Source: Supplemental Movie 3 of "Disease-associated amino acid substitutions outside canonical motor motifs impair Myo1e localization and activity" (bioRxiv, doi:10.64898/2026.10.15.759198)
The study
The authors examine two amino acid changes in the motor domain of human Myosin 1e (Myo1e), A92E and G562R, found together in one patient with childhood steroid-resistant nephrotic syndrome. They test the variants in podocyte-derived cells and as purified proteins.

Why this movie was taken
It is the G562R part of an in vitro motility (filament gliding) assay; companion movies show wild type and A92E under the same conditions. There are no cells. Purified Myo1e motor-IQ fragment (residues 1-725, GFP-tagged, made in Sf9 insect cells with calmodulin; 1 µM) is held on a nitrocellulose-coated coverslip by anti-GFP antibody. Unlabelled actin and ATP were applied first to block inactive heads. The white lines are rabbit muscle actin filaments labelled with fluorescent phalloidin, in buffer with 2 mM ATP and methylcellulose; the myosin is not shown. Single panel, widefield fluorescence, 63x objective, one frame every 10 s for 10 min (clock in min:s). Scale bar 10 µm.

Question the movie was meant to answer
How do actin filaments behave over time on a surface coated with G562R Myo1e when ATP is present?

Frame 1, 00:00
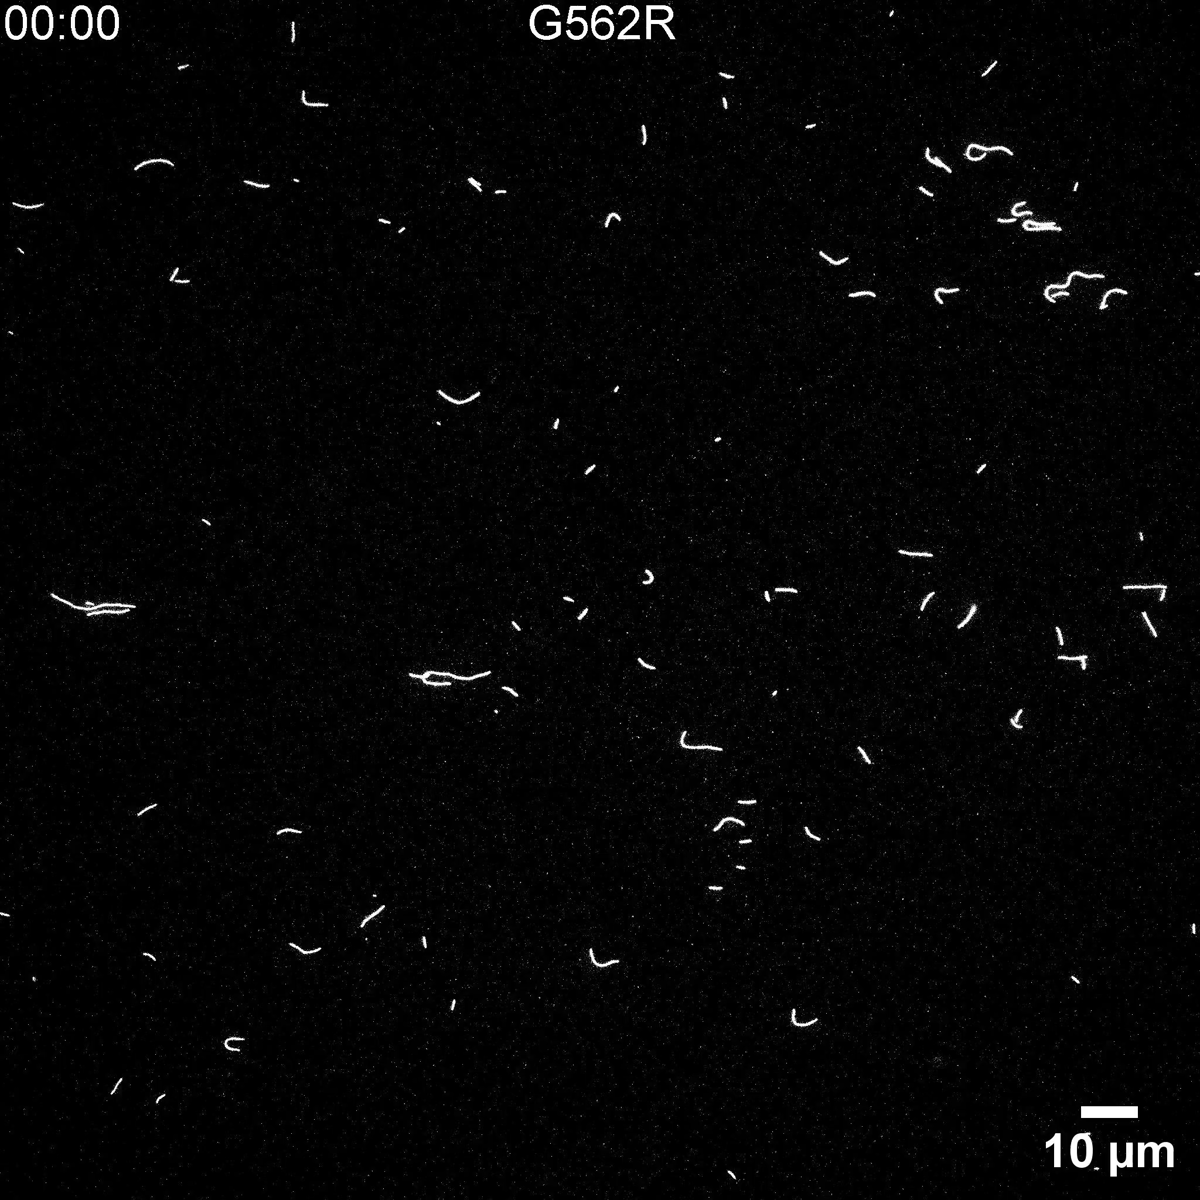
This is a reduced motor system: monomeric Myo1e heads with their calmodulin-bearing IQ neck, tethered by anti-GFP antibody, beneath phalloidin-stabilised actin. In a working myosin, ATP binding releases the head from actin. Hydrolysis re-cocks it, and rebinding with phosphate release drives the lever-arm swing. Because the heads are anchored, many asynchronous strokes by a barbed-end-directed motor such as Myo1e should push a filament along its own axis, pointed end leading. The assay asks whether heads carrying arginine in place of glycine 562 can still complete this cycle and produce movement. Failure could mean heads that bind without stroking, heads that bind too weakly, or too few folded heads on the surface.

At time zero, separate filaments, from about 1 µm to more than 10 µm long, lie along the coverslip, nearly all in sharp focus. They are therefore held close to the surface, but methylcellulose also confines filaments there, so this alone does not prove that G562R binds actin. Several bend into hooks and at least two close into loops, one round and one narrow, tight curves for a polymer with a persistence length of roughly 10 µm or more. Attachment points probably hold these shapes, whether set during landing and flow or by motor force. One frame cannot separate gliding from static attachment; displacement along the filament axis is the test.

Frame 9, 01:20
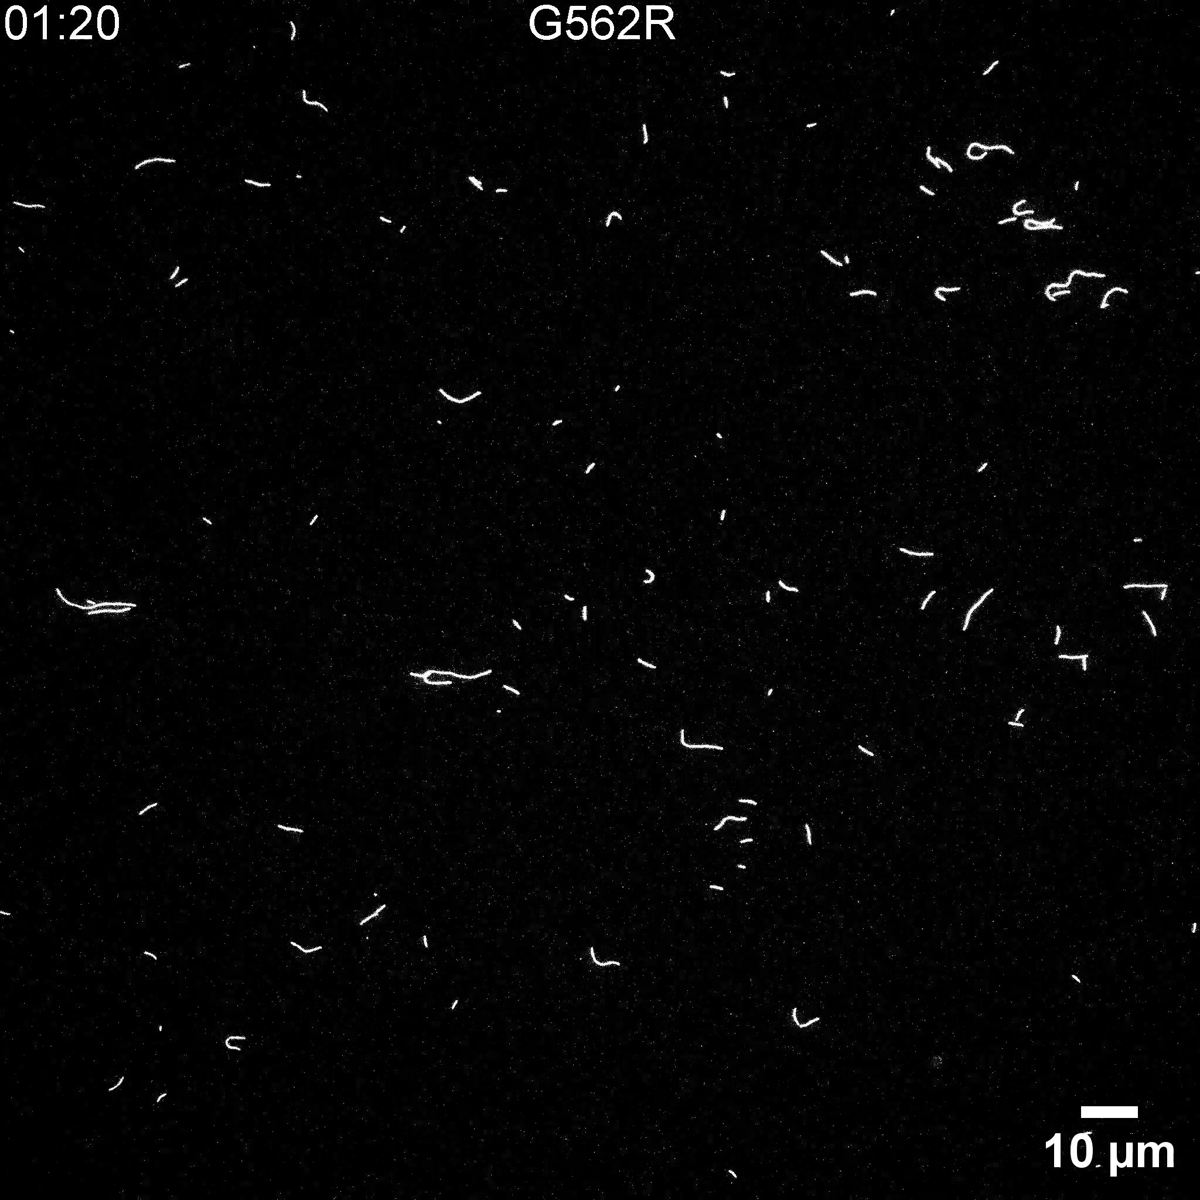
The G562R surface is holding filaments without transporting them. Over 80 s nearly every filament keeps its place, and the closed loop and most hooks keep their shapes; a shift of a few tenths of a micrometre is shared by the field, so it is stage drift. Gliding at even 50 nm/s would have carried each one about 4 µm along its axis.

What moves looks thermal: several short filaments pivot, and some bent ends swing or partly straighten, as expected of actin pinned at one or few points. One filament nearly doubled its visible length within 10 s, too abrupt for gliding; it probably unfolded or laid down a loose end. At least two bent filaments split near the bend, probably from bending strain or photodamage, and their pieces stayed put. A few short filaments landed.

The persistent bends strengthen the case for surface attachment, favouring binding without productive strokes over a surface lacking binding sites. Nonspecific sticking or inactive heads could also pin actin.

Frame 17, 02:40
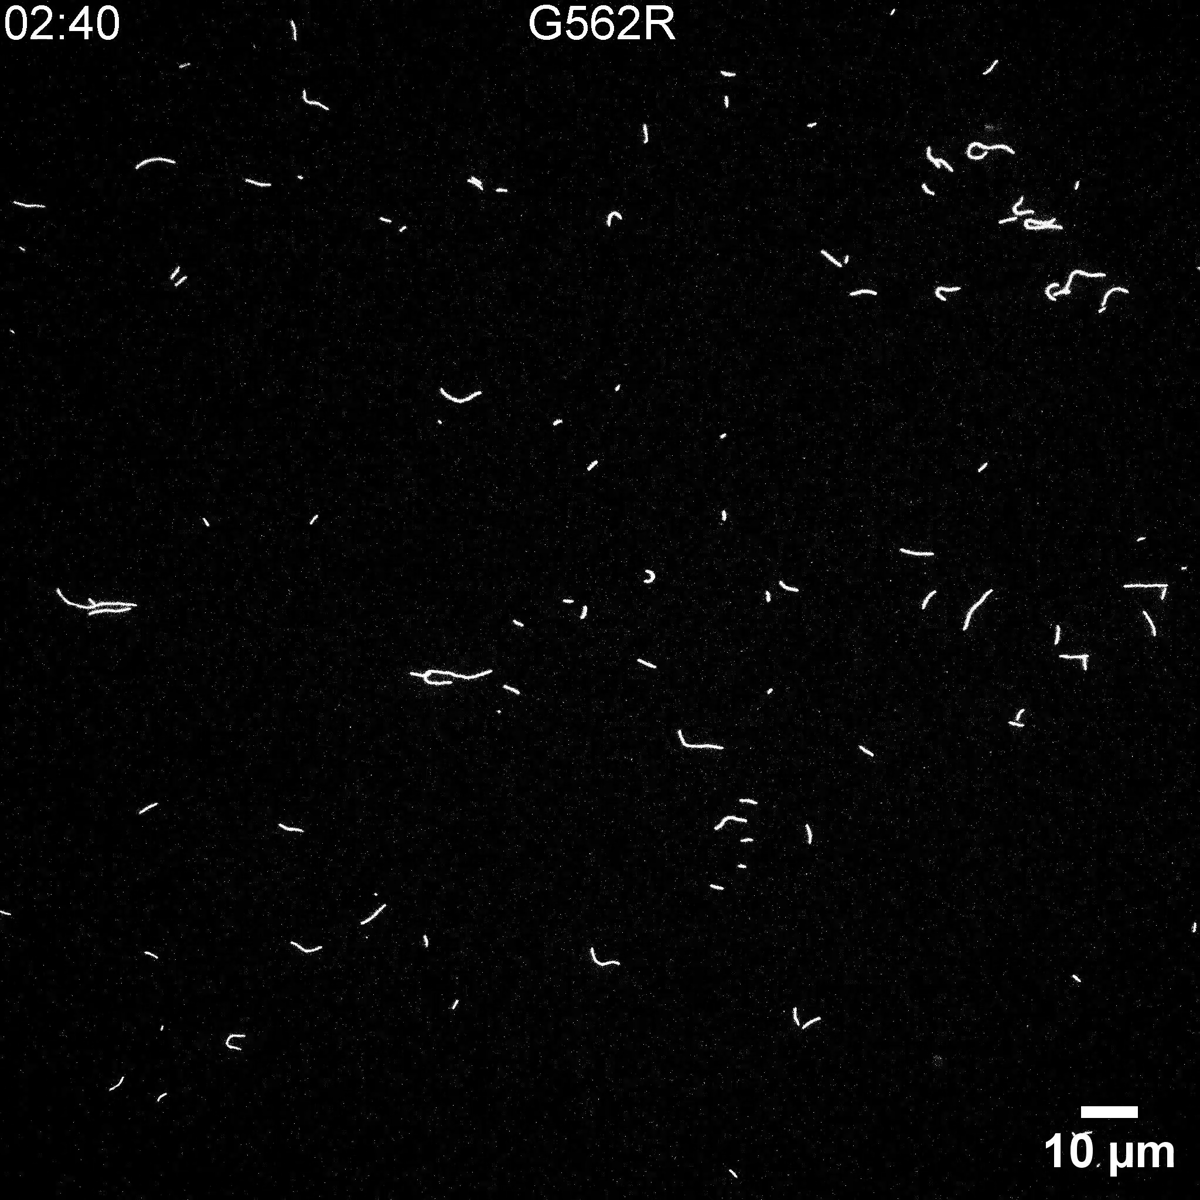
The G562R surface still holds actin without moving it. Over another 80 s the long filaments, the closed loop and most hooks stay where they were, apart from slight shared drift. Over the full 160 s, sustained gliding faster than a few nanometres per second should have been visible along a filament's axis.

Thermal motion continues at loosely held sites: several short filaments pivot in place, and one tight hook opens. A short filament near the right edge shows what weak attachment looks like: from 01:40 it wanders about 5 µm in unequal steps, its axis turning from frame to frame, and settles only at about 02:30. A motor would carry it along its own axis, so diffusion with brief captures fits better. A blurred filament hovers near the loop, probably still above the focal plane. So filaments can still reach the surface, and the long bound ones are not being carried off it.

A V-shaped filament has separated at its apex, and one arc seems to have shed a short piece from its curled end. The pieces remain beside their parents. Bending strain plus photodamage could explain this without motor force, though weak or opposing strokes cannot be excluded. The frames still cannot tell whether G562R heads or nonspecific contacts provide the anchors.

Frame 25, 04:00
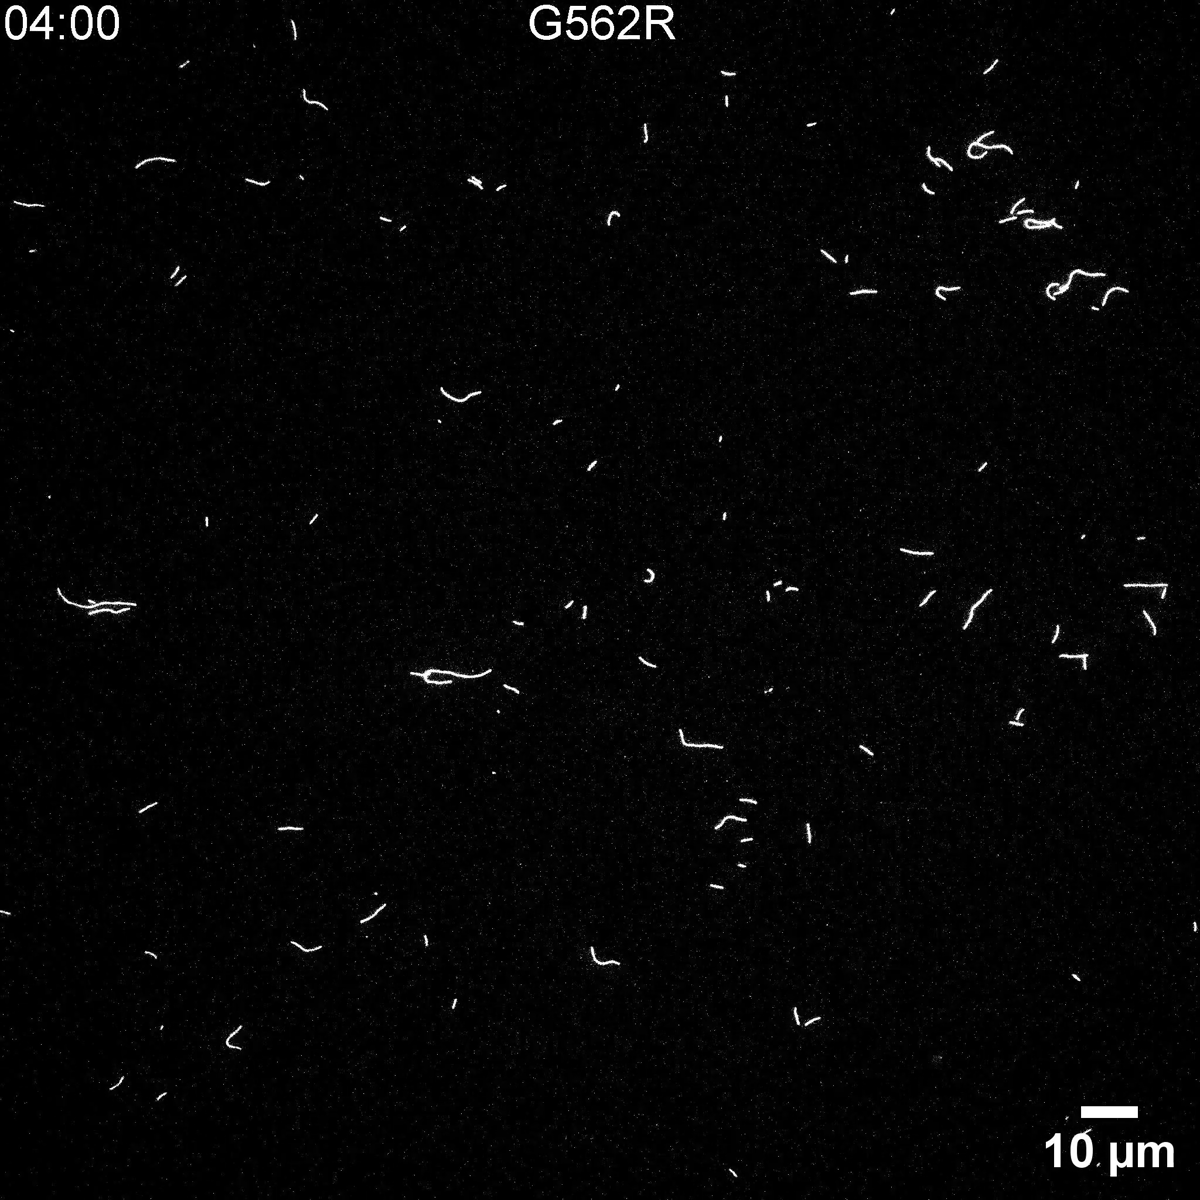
The G562R surface still anchors actin without transporting it. After four minutes the long filaments and the closed loop remain in place. Any sustained gliding by them must be slower than about 2 nm/s.

Binding continues: the blurred filament near the loop has come into focus across it and stayed, and a few short ones have arrived. One short filament lies about 2 µm from its former site, probably by loosening and diffusing, since neighbours did not follow. Elsewhere a C-shaped filament springs partly open, as stored bending would do once an end slips free.

Fragmentation also continues. A bent filament has split into two pieces that stay side by side. Another bent at its end, shed a short piece, and that piece drifted off and vanished within about 20 s while its parent stayed. That loss suggests point attachments, more than methylcellulose crowding alone, hold the parents, with too few on the fragment. Photodamage and thermal bending remain sufficient to explain the breaks.

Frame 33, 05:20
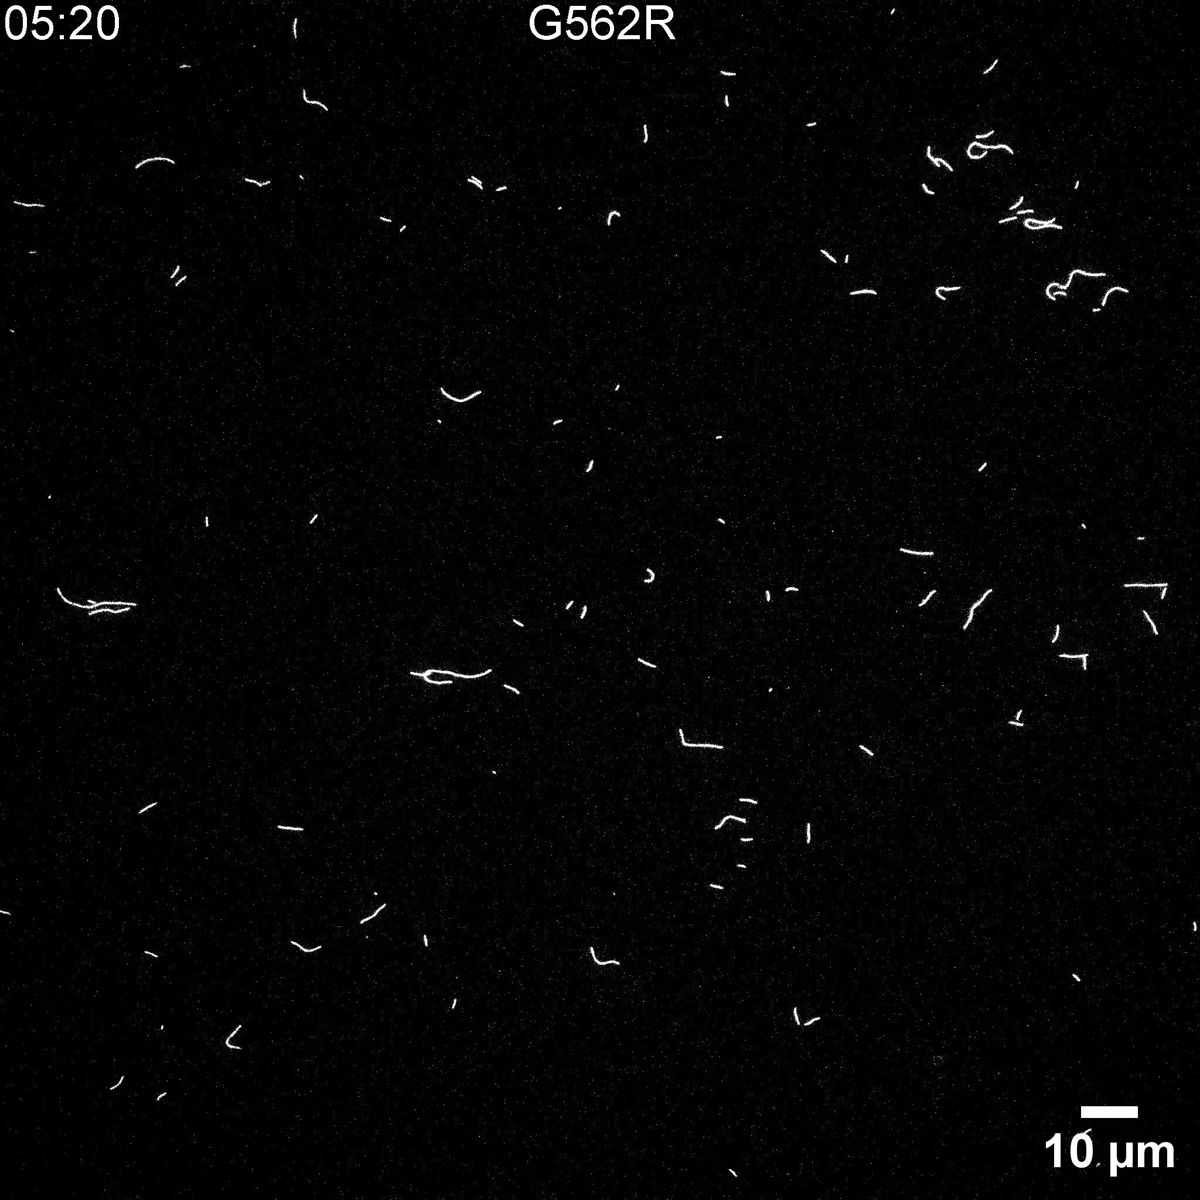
The G562R surface continues to hold actin without transporting it. After 320 s the long filaments still lie on their original tracks, so any sustained gliding must be slower than about 1-2 nm/s.

The changes are in attachment. A 2 µm piece, newly split from its neighbour at 04:00, swivels through roughly a quarter turn about its site until 04:30; by 04:40 only a blurred trace remains there, so it seems to have lifted off the surface rather than glided away. Two others swivel nearly a quarter turn about fixed sites. A dot-sized filament jumps about 1.2 µm by 04:20, again by 04:30 in a different direction, and about 1 µm more by 05:10. Such freedom implies that short filaments have only one or a few anchors. A surface crowded with rigor-like heads should pin them more rigidly, so strongly bound G562R heads are probably sparse here, or the anchors are nonspecific.

Contacts between filaments also open. One piece of the broken hook swings clear of its neighbour, and at 05:20 the strand that landed against the closed loop lifts its near end off it. The loop stays whole and the strand leaves nothing behind, so this is probably pivoting, not breakage.

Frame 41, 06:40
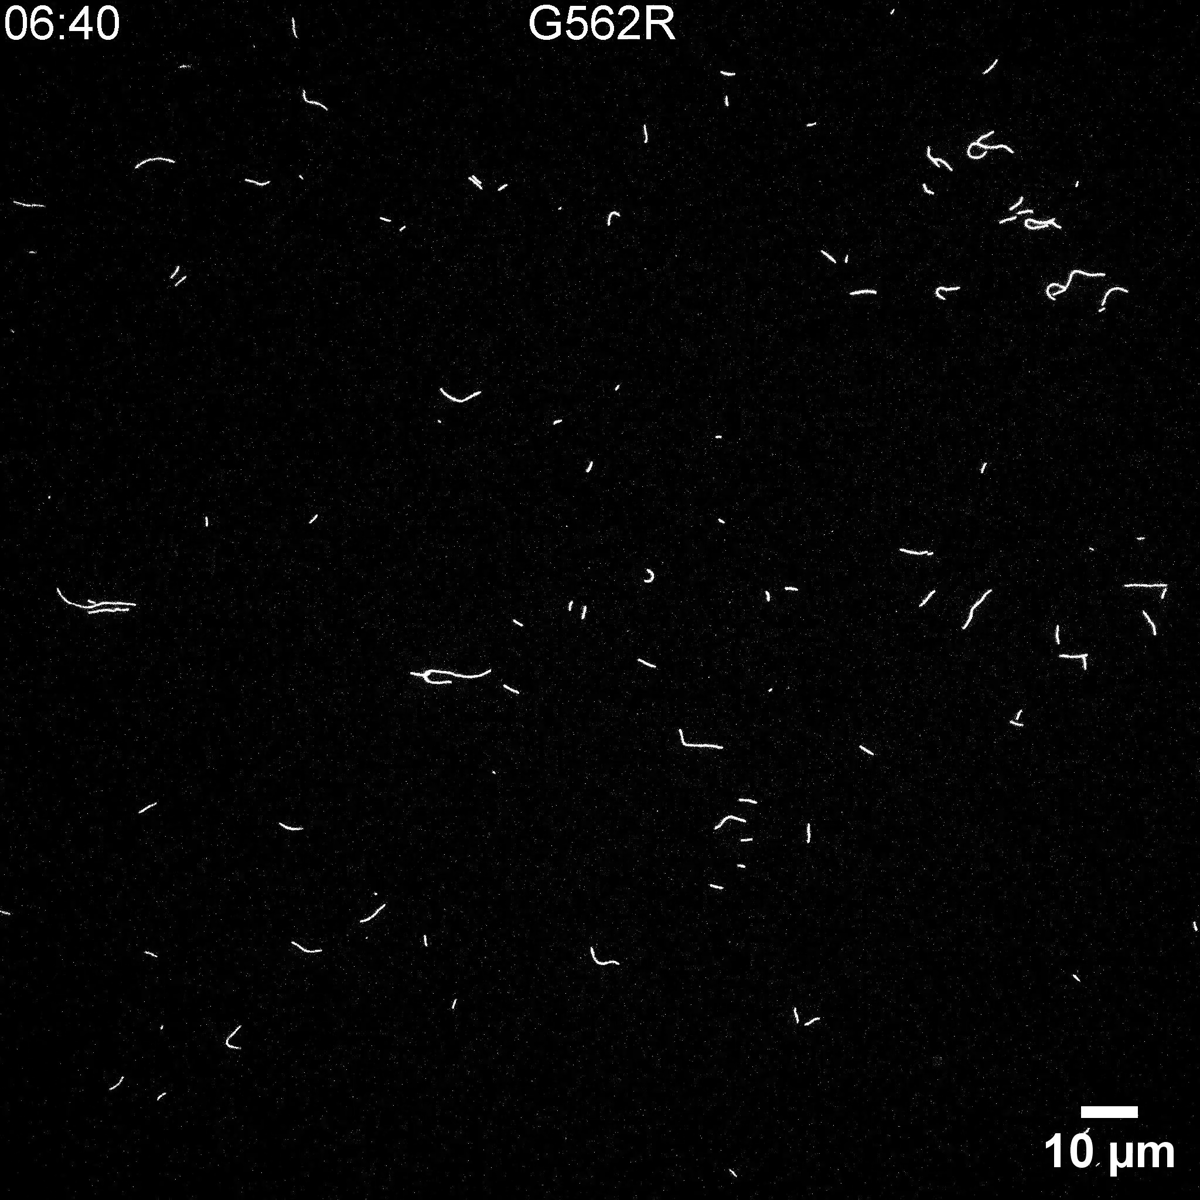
The G562R surface still holds actin without transporting it. At 400 s the long filaments remain on their original tracks, which puts any sustained gliding at or below about 1 nm/s, although methylcellulose would keep a filament that did glide in view.

The only sizeable displacement belongs to the dot-sized filament that hopped earlier. It is nearly still from 05:30 to 05:40, shifts about 1.5 µm by 06:00, lies about 4.5 µm away in almost the opposite direction by 06:10, moves another 1.2 µm by 06:20, then stops. A motor should carry it steadily one way; uneven hops that reverse suggest release, diffusion and recapture. Other short filaments swivel in place. The strand beside the closed loop swings back to touch or overlie it, so it too is free to pivot.

By 05:50 one straight filament has kinked and apparently snapped near its end, and both parts stay put, consistent with photodamage plus bending. Sparse anchors remain the best explanation, but whether they are G562R heads still needs a myosin-free control.

